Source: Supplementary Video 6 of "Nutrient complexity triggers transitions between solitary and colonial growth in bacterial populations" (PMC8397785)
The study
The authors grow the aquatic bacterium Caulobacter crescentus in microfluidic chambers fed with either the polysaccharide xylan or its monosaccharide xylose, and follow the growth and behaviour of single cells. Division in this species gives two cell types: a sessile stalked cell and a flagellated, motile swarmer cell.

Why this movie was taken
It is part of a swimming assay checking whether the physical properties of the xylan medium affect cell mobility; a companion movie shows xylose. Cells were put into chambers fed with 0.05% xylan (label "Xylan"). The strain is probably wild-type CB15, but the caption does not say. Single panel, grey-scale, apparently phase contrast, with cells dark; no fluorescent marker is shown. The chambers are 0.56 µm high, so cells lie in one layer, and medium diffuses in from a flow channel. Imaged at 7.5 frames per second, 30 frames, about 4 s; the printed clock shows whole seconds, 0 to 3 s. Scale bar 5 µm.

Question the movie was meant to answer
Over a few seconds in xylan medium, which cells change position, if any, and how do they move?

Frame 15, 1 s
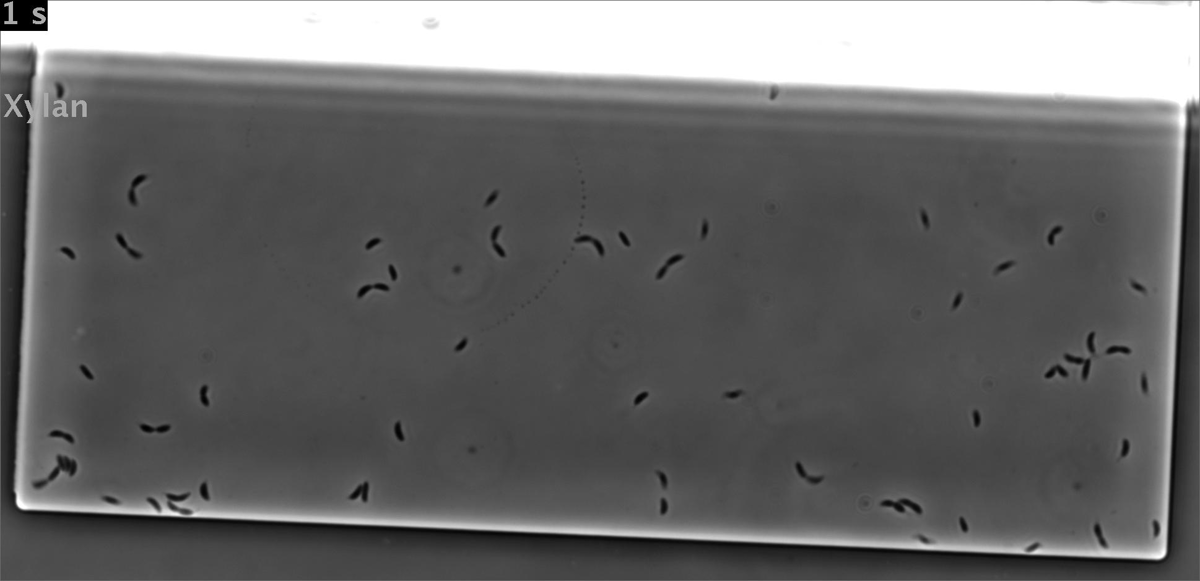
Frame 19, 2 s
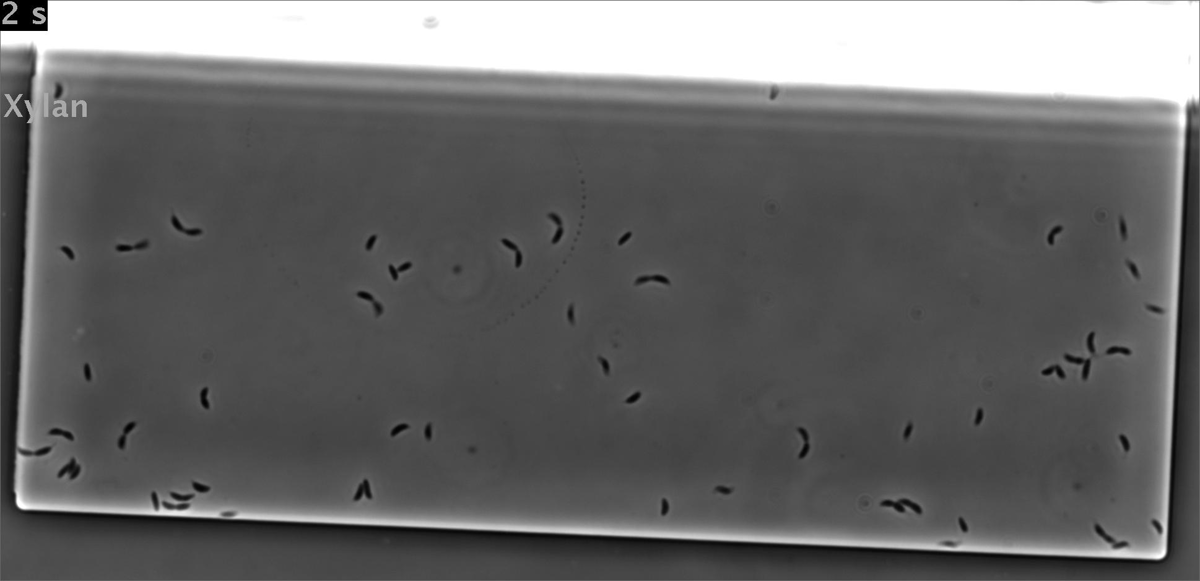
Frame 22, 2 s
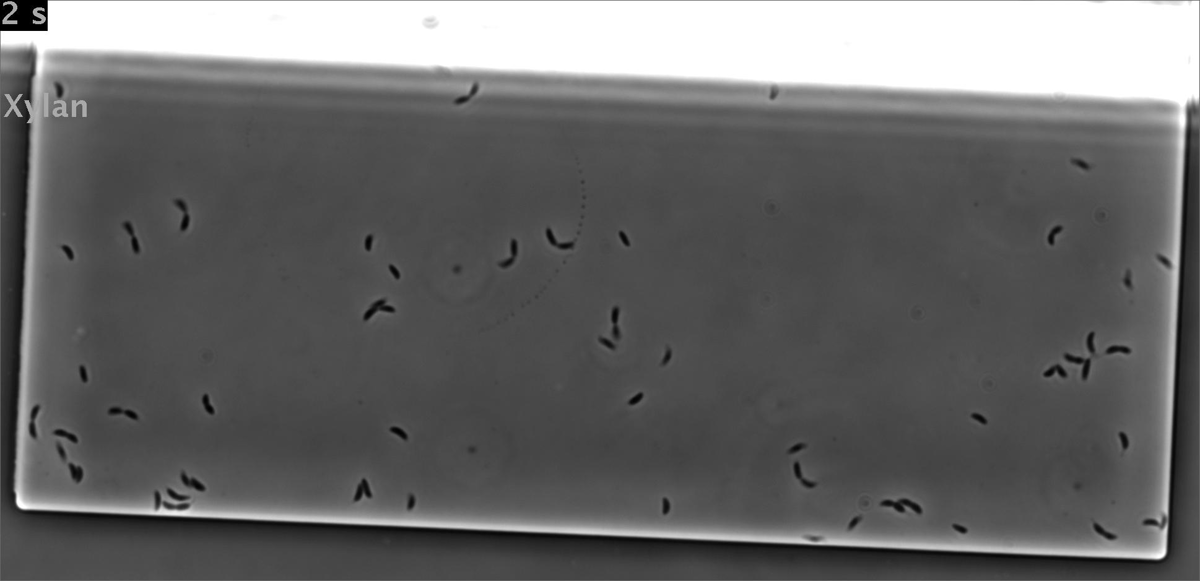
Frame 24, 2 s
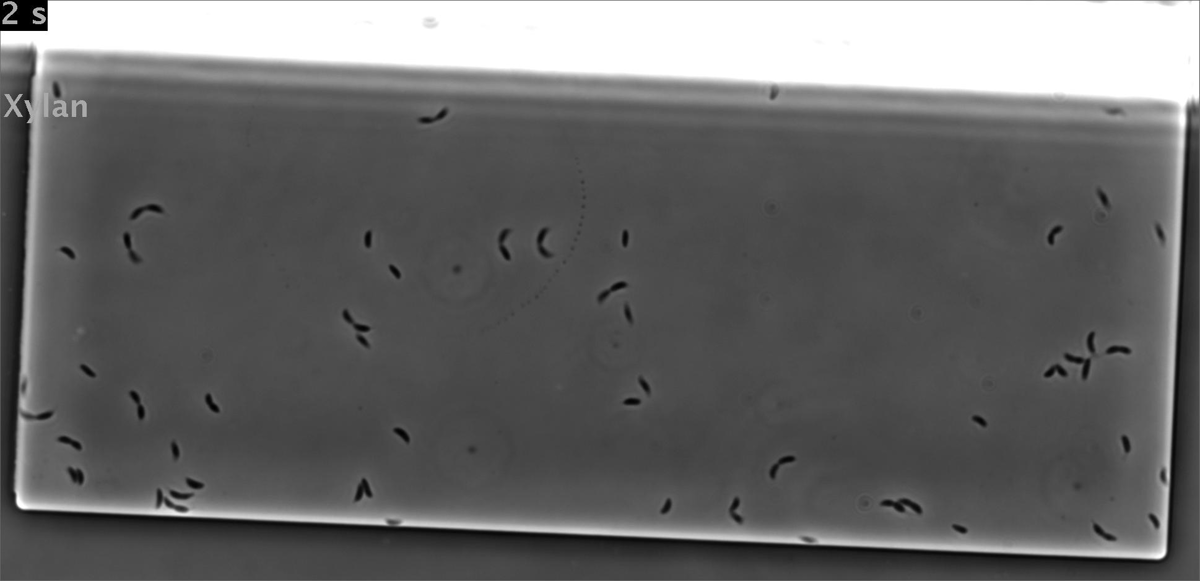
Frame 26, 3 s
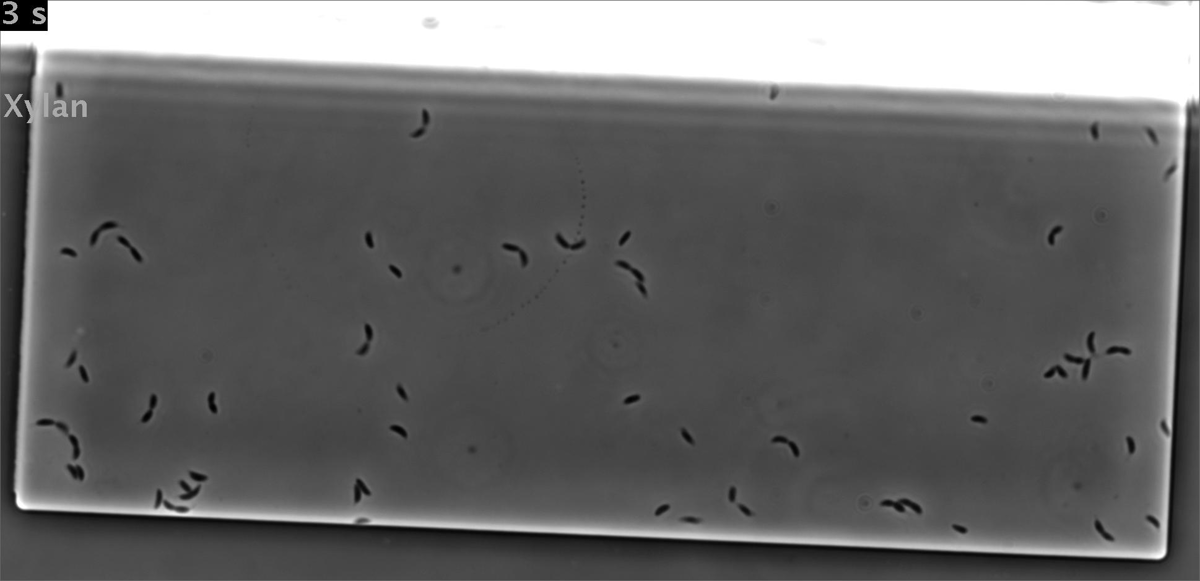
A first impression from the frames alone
One swimmer appears to return repeatedly to the same resting group before moving to another resident. A single cell glides along the closed wall beneath the group (frames 15-18), stands just past it (19-20), then appears in the group (21-22). It leaves by about 3 µm, is in the same place in frames 23 and 24, and is back in the group at 25, nearly retracing its path. It leaves again at 28 and lies against the nearly still curved cell at 30. Earlier notes treated parts of this as separate visitors, but positions and numbers fit one cell. Caulobacter's forward-backward swimming would make a swimmer re-encounter what it just left, so reversals could raise contact time with neighbours that release xylan fragments. That benefit is speculative. The apparent halts may be reversals midway through a frame interval.

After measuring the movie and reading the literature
Reversing swimmer revisits the same resting cells
In two seconds one swimming bacterium passes or touches the same small group of attached cells three times and then reaches another resident, apparently because it keeps backing up along its path; one swimmer in the xylose control movie also returns once to a resident.

The first reader saw one swimmer come back to a resting group and then move on. The pixels agree. A short cell runs between the group and the closed wall (frames 15-18), stops advancing just past it (19-20), passes the group's right edge (21-22), goes out about 3.5 µm (23-24), returns to within 0.35 µm of its earlier position (25), is wedged against a curved resident (25-27), then leaves and reaches a second, slowly moving resident at frame 30. That is three encounters by one cell: two passes and one hold. Run steps are 2.7-3.9 µm per frame, and small steps come at the turns. My first search for rival swimmers was too blind to count (it found the focal cell in 3 of 16 frames). A better one found it in 16 of 16, and the other blobs within reach match wobbling residents. Identity is therefore likely, though the cells are unlabelled. Drift and repeated frames are excluded.

The best explanation is ordinary back-and-forth swimming, which is inferred: the reversals fall between frames. Turns about 0.5 s apart fit published CB15 motor-switch intervals (median 0.64 s). Another xylan swimmer retraces its path, and one xylose swimmer travels about 20 µm, reverses and is back beside the same resident about 1.6 s later. These were chosen because they reverse, so they give no rate. They do show that one return can happen without xylan.

Are three encounters expected by chance? In a simulation with this chamber's walls and resident sites, blind reversers visit one site at least twice in 7-13% of cases, against 1.4% without reversal, but at least three times in only 0.2-2.1%. So reversal raises repeat visits, yet this cell is an uncommon example. It was picked by eye, and the simulated sites are smaller than the real group and cannot jam a cell, so I do not read this as attraction; nor is attraction excluded.

The suggested benefit, more xylan fragments through longer contact, is untested: nothing here measures nutrient, attachment or occupied against empty sites. The hold is most simply a jam, and backing out of jams is described in E. coli.

The source paper uses the movie to compare swimming speeds. Supplementary Fig. 9, which by its legend plots swarmer trajectories, could not be opened, so it may show such reversals. Caulobacter reversal is well known; what is left is one example of repeated meetings with the same residents. I score it low.

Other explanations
1. Different swimmers at each visit (about 10%). For: unlabelled, similar cells; the wall and group crowd the view. Against: 16 of 16 frames contain the focal cell, and the extra blobs within one step match residents.

2. True pauses at 19-20 and 23-24 instead of reversals midway through the interval (about 10%). For: both give small net steps; a few Caulobacter pauses are reported. Against: direction changes at each, and very short stalls are the norm. Not resolvable at this frame rate.

3. Attraction or transient adhesion to residents, or to xylan fragments (about 10%). For: the hold at 25-27, and three encounters being only 0.2-2.1% under blind reversal. Against: a head-on jam explains the hold; the simulation understates group size; one xylose swimmer also returns.

4. Wall or neighbour contact turning the cell (partial contributor). For: turns at 19-20 and 25-27 are at the wall and in the group. Against: the 23-24 turn is in open space.

5. Movie artefact (<1%).

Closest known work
Nearest: PMC4302598 (opened): CB15 wild-type swarmers alternate forward and backward, median switch interval 0.64 s, little changed by polymer. Same: species and wild type, reversal, interval. Differs: cells far from boundaries and no resident cells. Left as new: only the example of one reversing swimmer meeting the same residents repeatedly in a thin chamber.

PMC7568532 (opened): solitary Caulobacter run-reverse-flick; rolling rosettes almost retrace their path. Differs: no swimmer revisiting attached cells.

PMC8175578 (opened): Caulobacter run-reverse-flick in 3D chemotaxis. Differs: data near surfaces excluded.

PMC12173485 (opened in passages): model of run-reverse advantages for tracking small food sources. Differs: chemotactic model in flow, no cell data.

PMC7326100 (opened): jammed E. coli escape by backing up, like the exit after frame 27. Differs: species and flagella.

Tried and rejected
- First detector for rival swimmers: found the focal cell in 3 of 16 frames, so replaced by one with 16 of 16.
- Open-space simulation as sole null: started at the target and had no walls, so repeated with walls, flicks and the movie's resident sites; the result was less favourable to 'unsurprising', and is reported.
- Following the cell before frame 15: a cell at (109,506) in frames 11-12 may be the same, but the corner is crowded at 13-14.
- Automatic tracks for a population reversal rate: they mix rotating residents with swimmers and swap cells, so no rate is given.
- Area as a fingerprint: focal 105-118 px, another swimmer 110 px.
- Opening Supplementary Fig. 9: refused twice.

